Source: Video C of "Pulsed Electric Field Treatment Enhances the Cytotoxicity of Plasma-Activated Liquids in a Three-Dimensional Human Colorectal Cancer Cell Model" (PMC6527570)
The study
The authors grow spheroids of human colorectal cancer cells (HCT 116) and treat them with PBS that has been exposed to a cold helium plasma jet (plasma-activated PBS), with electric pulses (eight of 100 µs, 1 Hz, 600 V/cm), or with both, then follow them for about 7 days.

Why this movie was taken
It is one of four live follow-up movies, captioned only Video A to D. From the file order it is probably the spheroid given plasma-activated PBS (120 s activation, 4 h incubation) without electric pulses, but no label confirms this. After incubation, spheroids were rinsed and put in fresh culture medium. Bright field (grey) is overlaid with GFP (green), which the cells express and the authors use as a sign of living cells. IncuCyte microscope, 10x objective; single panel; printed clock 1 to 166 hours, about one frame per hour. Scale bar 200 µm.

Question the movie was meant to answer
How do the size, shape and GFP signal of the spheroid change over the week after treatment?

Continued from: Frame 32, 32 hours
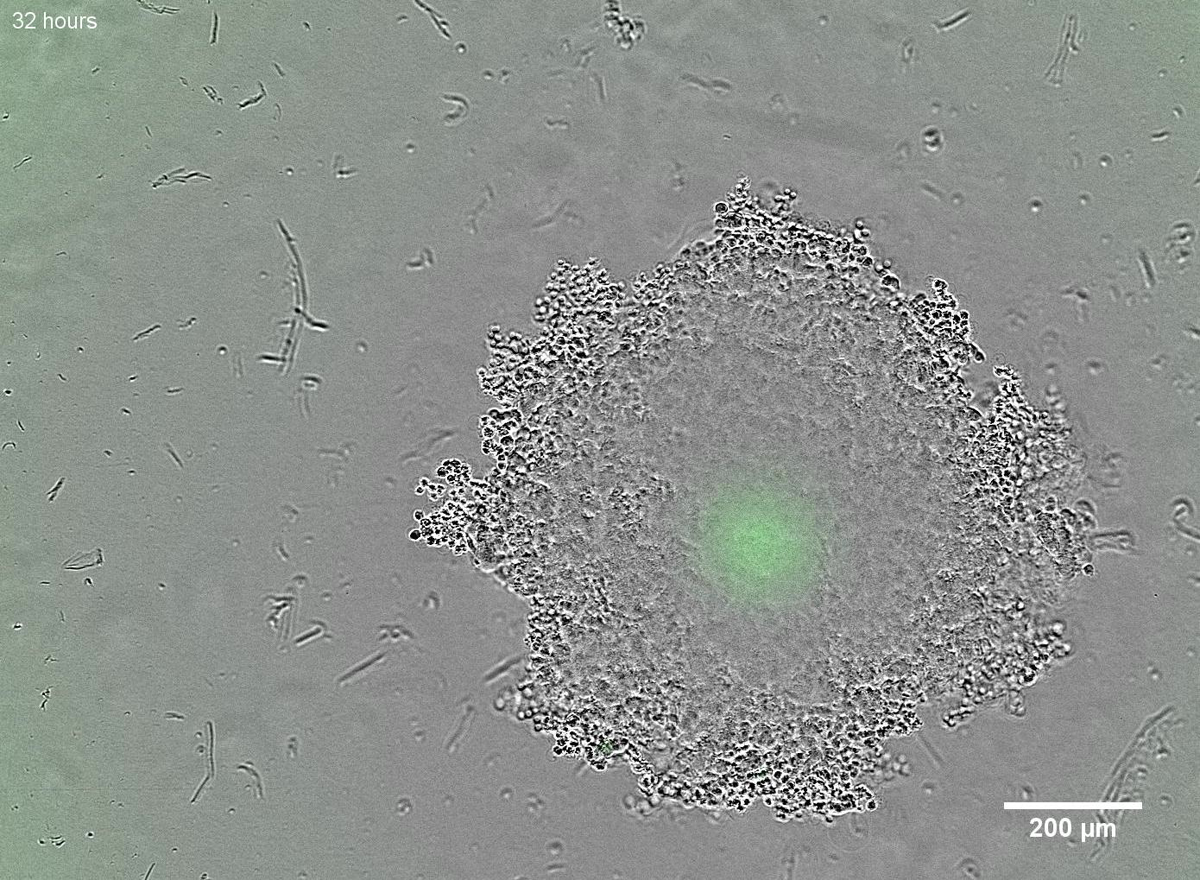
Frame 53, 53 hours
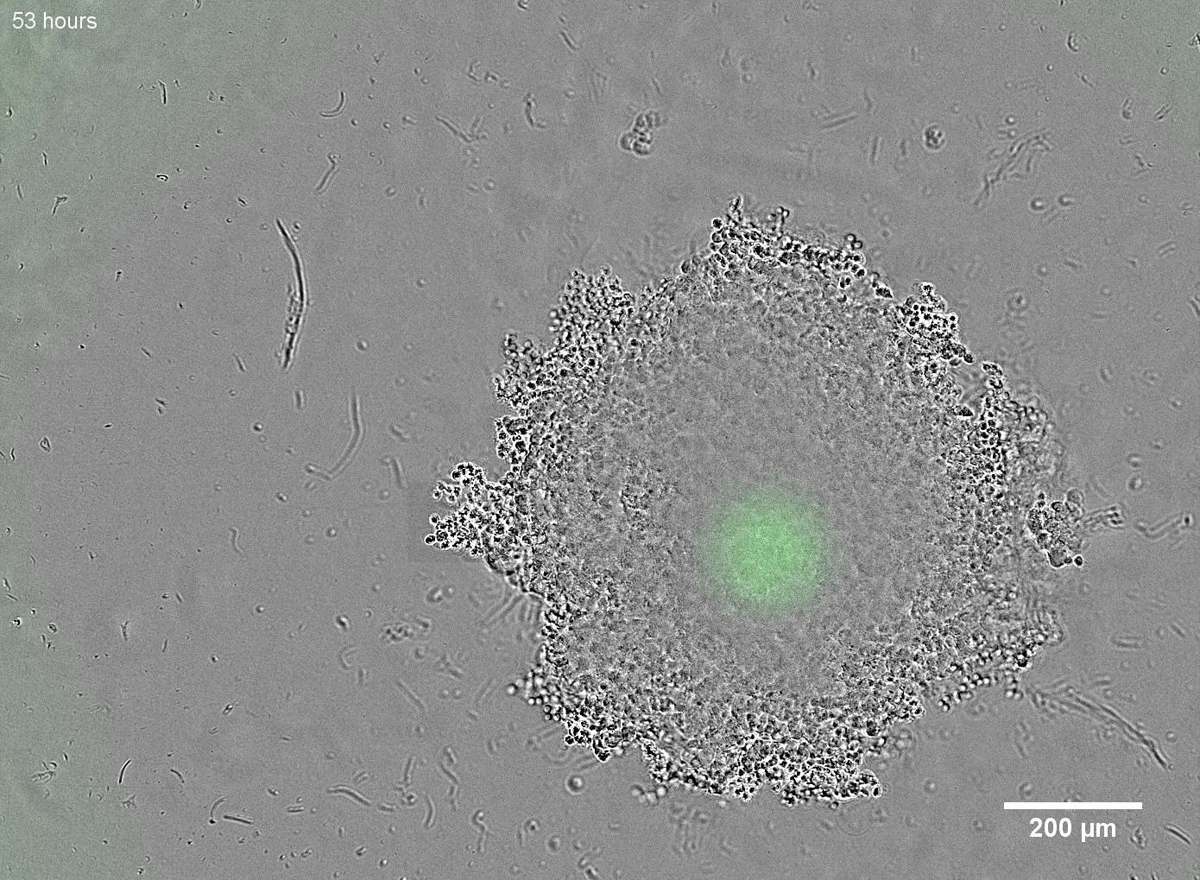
The deep cells now look more likely to include living survivors, because their GFP stops declining and begins to recover. The signal sinks slowly to a low at about 40-44 hours, then turns: by 53 hours total GFP in the glow is about a fifth above that low, back near its level at 32 hours, and the glow looks more even and sharper-edged. Without new synthesis, GFP lasting about a day should have kept falling, so this weakens my earlier alternative of protein merely trapped in dead tissue. The medium haze fades identically in the other wells, including one whose spheroid has lost all GFP, so display rescaling is not the cause. Survivors may be making GFP again, helped if fewer respiring outer cells let more oxygen reach them, since GFP needs oxygen to mature. Compaction could also concentrate the signal.

The surrounding GFP-negative tissue keeps contracting gradually, drawing in by roughly 10-35 µm around most of its circumference and reducing its area by about a tenth. One flank clump stands apart as neighbouring tissue recedes, so its attachment is probably weak. Shrinkage of dead cells or contraction by survivors could drive this. The last GFP-positive rim spot has disappeared, and no proliferating outer layer has formed: the core may be recovering, but the spheroid is not regrowing.

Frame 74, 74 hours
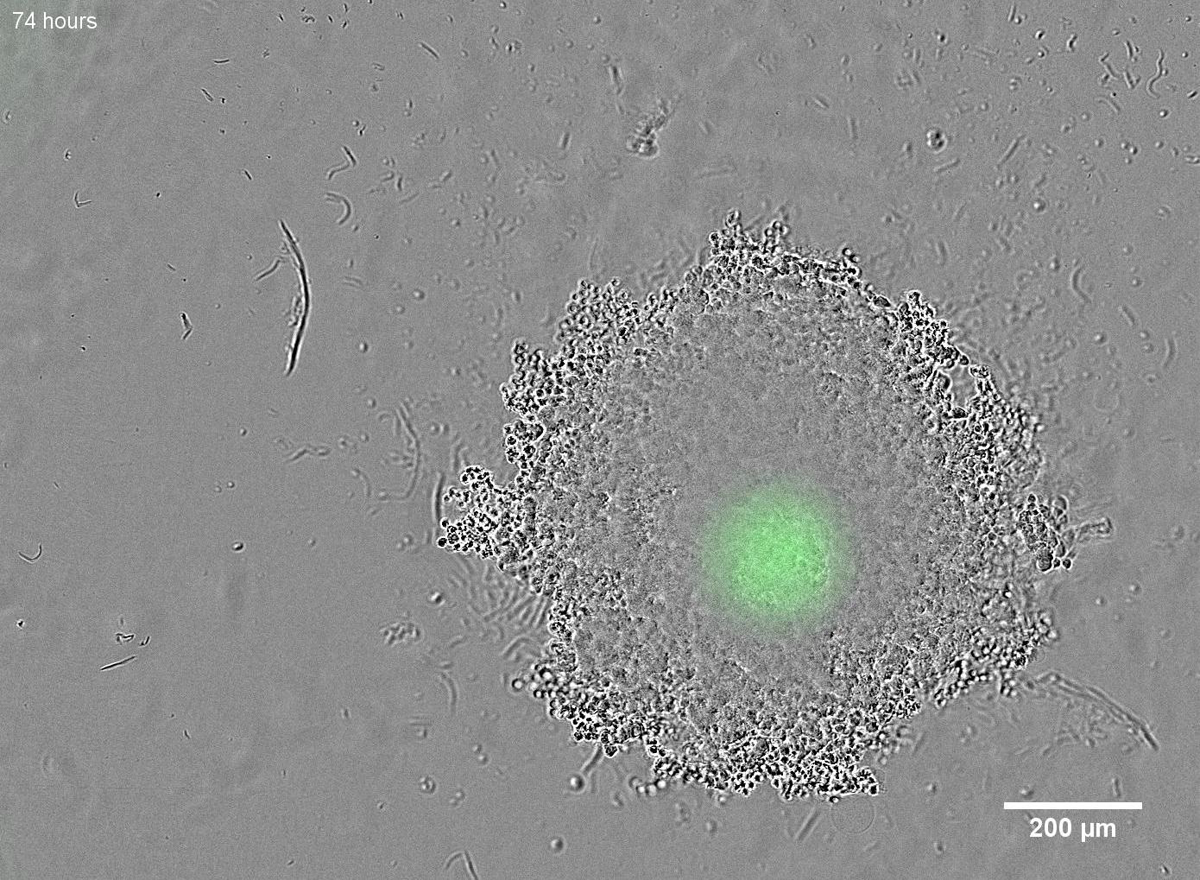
Living cells in the core are probably regrowing, not just persisting. Over these 21 hours their total GFP nearly doubles, steadily and with no sudden step. The haze fades identically in wells with and without a living core, so this is not display rescaling. A doubling in about 23 hours is close to the HCT 116 cell cycle, about 19 hours in rich monolayer culture (PMC6218095). Most of the rise is in brightness, however: at half its peak the glow widens by only about 5%. So the cells may be filling and packing the space they already hold, or each may be making more GFP, and real enlargement is not yet established. A curved, textured boundary also emerges in bright field along one side of the core from about 60 hours, independently suggesting that cells there are forming a compact mass again. No divisions are resolved.

The surrounding tissue stays GFP-negative and keeps drawing in, by some 10-25 µm on most sides and hardly at all on one. Flank clumps move inward with it, so they are better attached than I suggested. This dead or dying shell probably shrinks and settles while survivors recover inside it, and no GFP-positive cells have yet reached the rim.

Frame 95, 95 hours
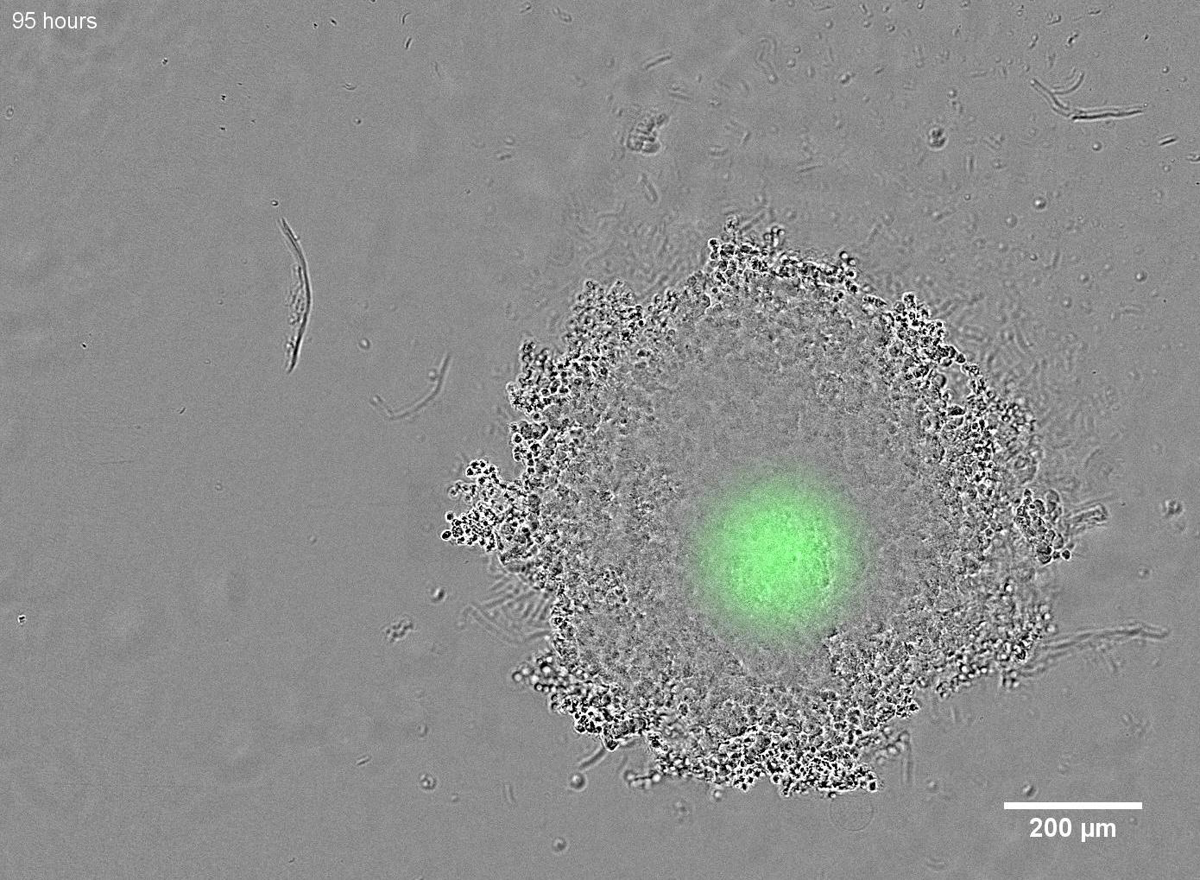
Surviving core cells probably keep regrowing, and the core is now also enlarging. Its total GFP rises by about 70%, a doubling time near 28 hours, and the glow widens by about 12-15% at half its peak, to roughly 175 µm, spreading fairly evenly in all directions, as growth of a rounded mass would. If the core is spherical, that width means about 40-50% more volume in 21 hours. GFP has risen faster than volume since 53 hours, so more GFP per cell, or denser packing, probably accounts for part of it. A mixture of dividing, arrested and dying cells after oxidant damage would fit a pace somewhat below the HCT 116 maximum. The textured boundary along one side of the core has not clearly moved outward.

The GFP-negative shell has nearly stopped contracting, drawing in by only 5-10 µm in places. It neither bulges nor regains GFP, so the core apparently expands within loose, probably dead tissue. The rods and filaments now thin out in open medium.

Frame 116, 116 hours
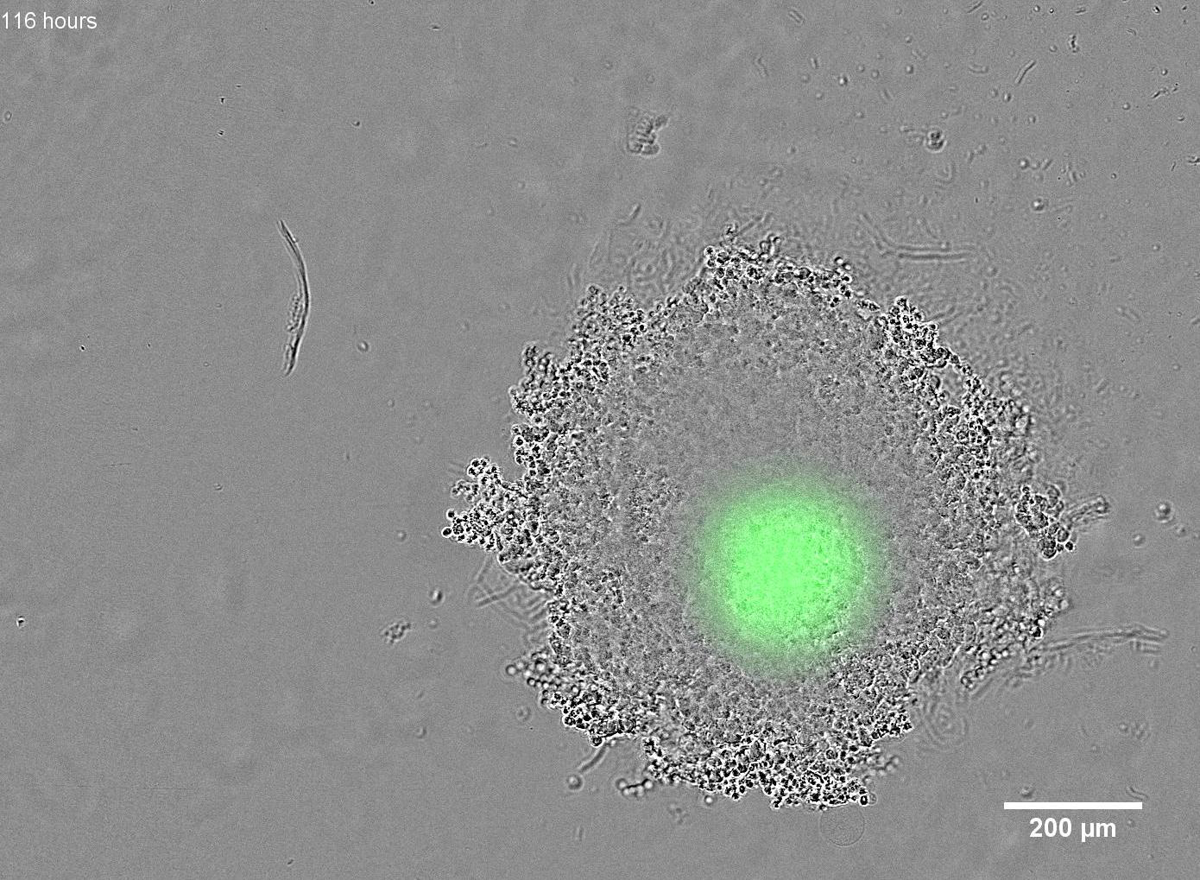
The surviving core probably keeps regrowing, and now faster in volume. Its GFP brightens steadily and the glow widens by about 17-26%, depending on where its blurred edge is drawn, to roughly 220 µm at half its peak. If the core is roughly spherical, that means about 60-100% more volume in 21 hours, which approaches ordinary HCT 116 doubling. The centre reaches saturation in this interval, which exaggerates the upper figure, but the textured bright-field boundary beside the core also appears to have moved outward, supporting real enlargement.

Growth looks lopsided: the core edge advances toward the lower and right flanks, while the opposite edge barely moves. Part of this is displacement, since the core and lower rim shift outward together by about 15-20 µm, mainly in the last few hours. The core may be pushing the loose shell, or poorly anchored tissue may have slipped.

The rest of the GFP-negative shell changes little and does not regain signal, so the survivors have not visibly repopulated the rim.

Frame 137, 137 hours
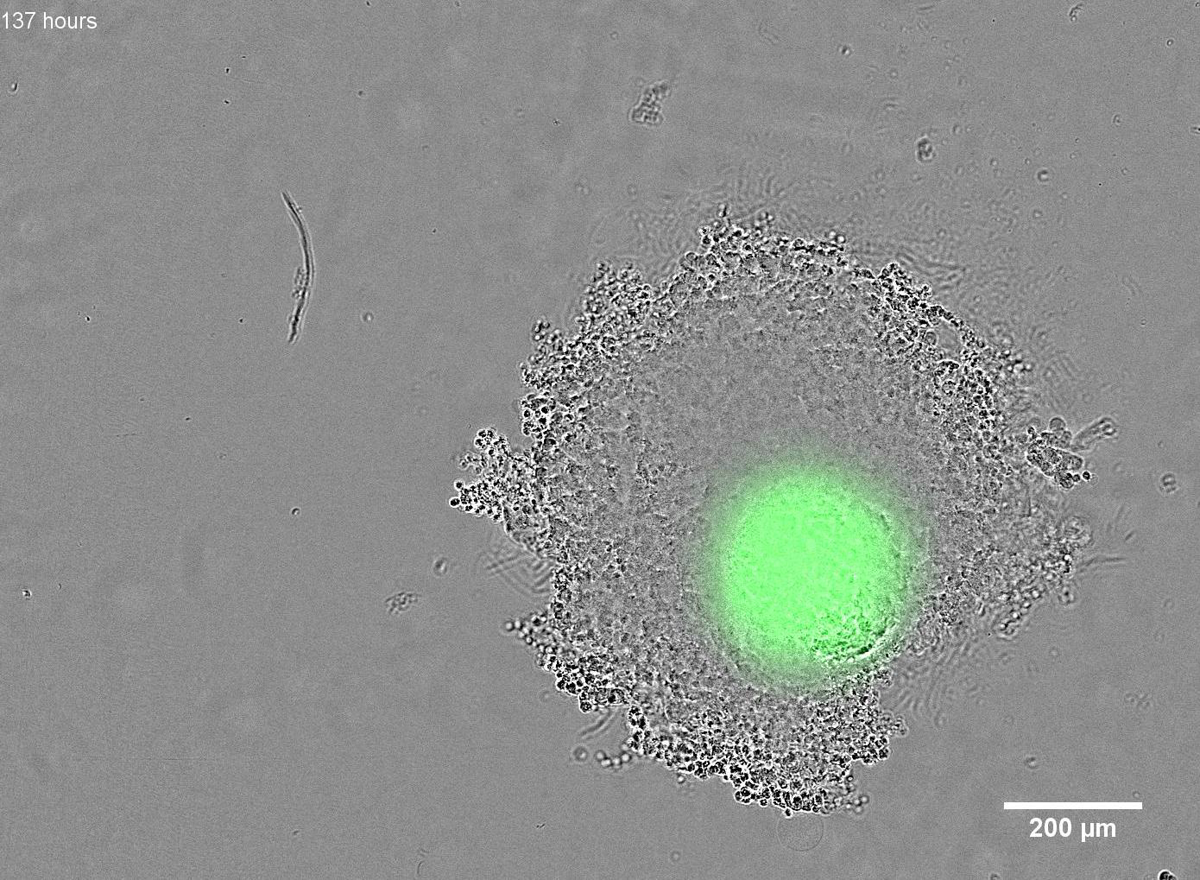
The surviving core is still probably regrowing, and it now seems to be pushing its way out through the dead shell. Its GFP glow widens by about 17-26%, to roughly 280 µm at half its peak. Most of it is saturated, so brightness says little about growth, but a curved, sharp bright-field edge now bounds the core on its lower-right side. This suggests that adherent cells have rebuilt a compact surface, like a small new spheroid. If the core is roughly spherical, its volume rises by 60-100%, near the usual HCT 116 doubling at the upper end.

Relative to the upper and left shell, the core shifts outward by some 50 µm toward the lower right. The shell parts in front of it: the bottom piece slides sideways by about 30 µm, moving outward only slightly, while the right flank slides the other way, up and outward by nearly 50 µm, widening the gap between them. Expansion against loose dead tissue would explain this parting, which favours pushing over the passive slippage I allowed at 116 hours, although rolling of the core could contribute. The shell remains GFP-negative.

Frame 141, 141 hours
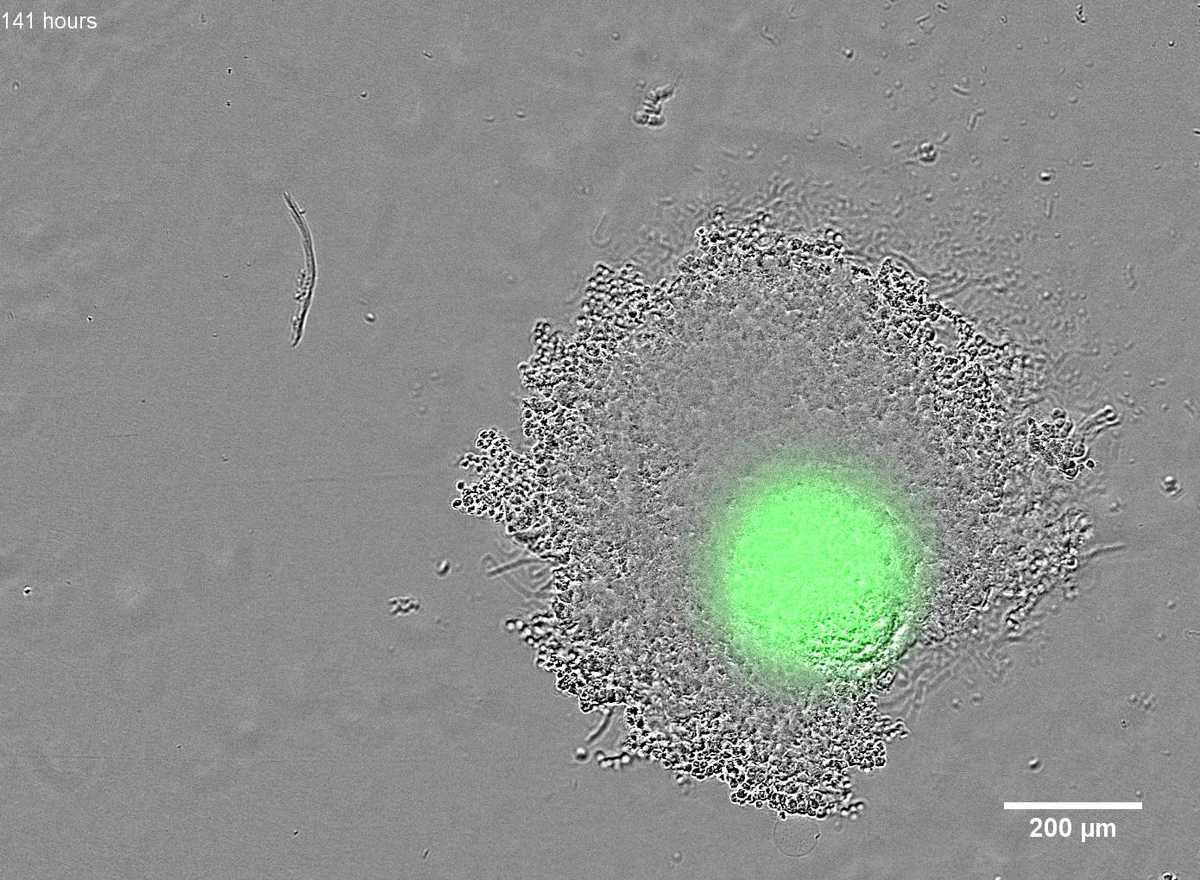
The surviving core probably keeps enlarging toward the gap in the shell, but four hours add only a small step. Its GFP glow widens by just a few percent, mainly on the lower-right side, while the opposite edge stays put. That is no more than expected in four hours at the earlier growth rate, and it is close to the uncertainty of a blurred, saturated glow.

The better evidence is in bright field: the compact, textured surface of the core extends along more of its lower-right side and now lies almost against the notch between the right and bottom shell. Focus shifts from hour to hour, so only part of that advance is secure. If the core does reach open medium there, its cells should gain better access to oxygen and nutrients.

The shell stays GFP-negative and most of it is stationary. Its right flank, however, slips on by about 10 µm away from the gap, roughly the pace of the preceding day, so the parting of the shell probably continues, although this is near the limit of what the changing focus allows. No living cells are seen migrating out.

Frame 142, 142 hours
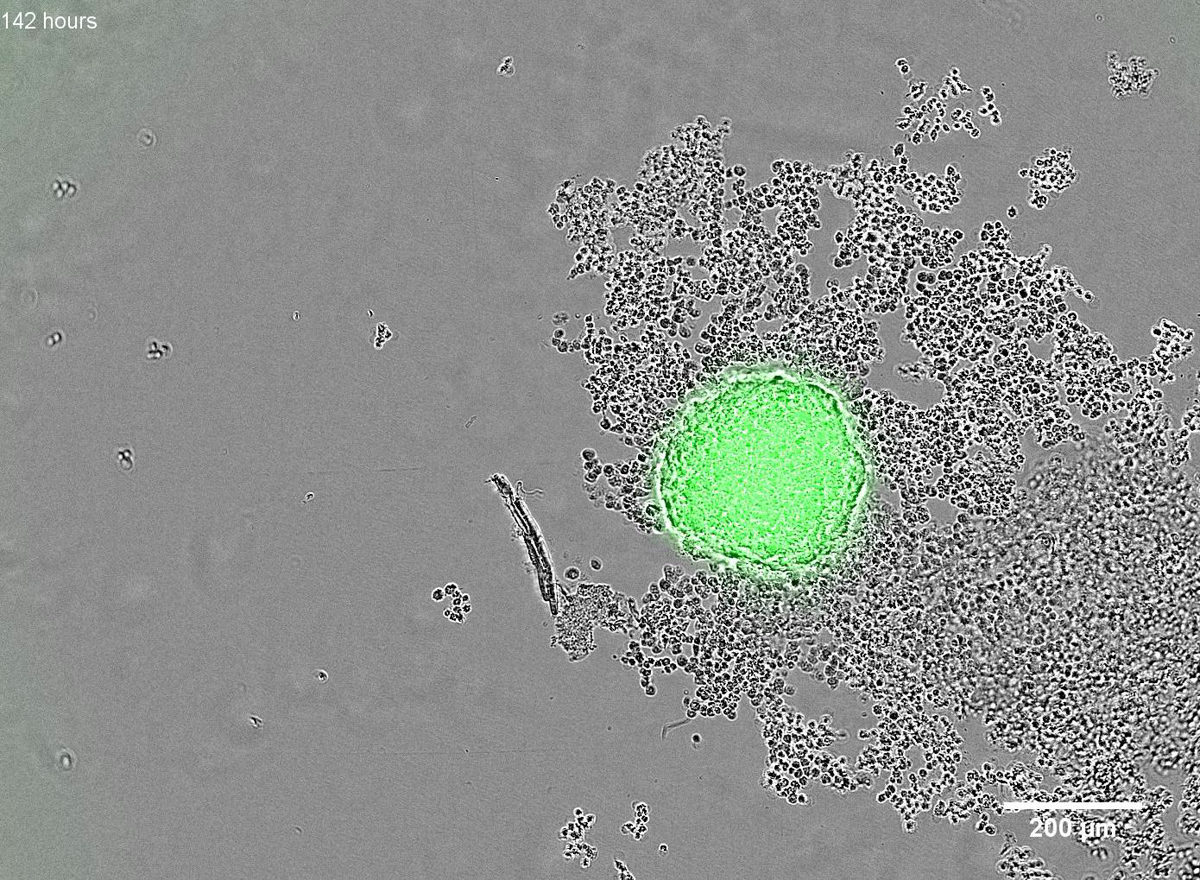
The dead shell has been broken apart, exposing the living core as a compact new spheroid. Within one hour the shell scatters into rounded, GFP-negative cells in loose sheets and small clumps, with a thicker heap remaining on one side. Growth or migration cannot act this fast. The free debris is also rearranged and a faint haze returns at the far edge of the well, much as at 5 hours, so fluid flow, probably a medium change, likely did the tearing.

The same disturbance tests adhesion: shell cells come apart while the core stays whole, with a sharp, continuous edge and bright GFP throughout. Its cells have evidently kept or rebuilt strong junctions, probably E-cadherin-based. The core measures about 300 µm across, close to the earlier glow, so my width estimates were not mainly blur, and this hour adds no clear growth. Part of its surface now faces open medium, which should improve oxygen and nutrient supply.

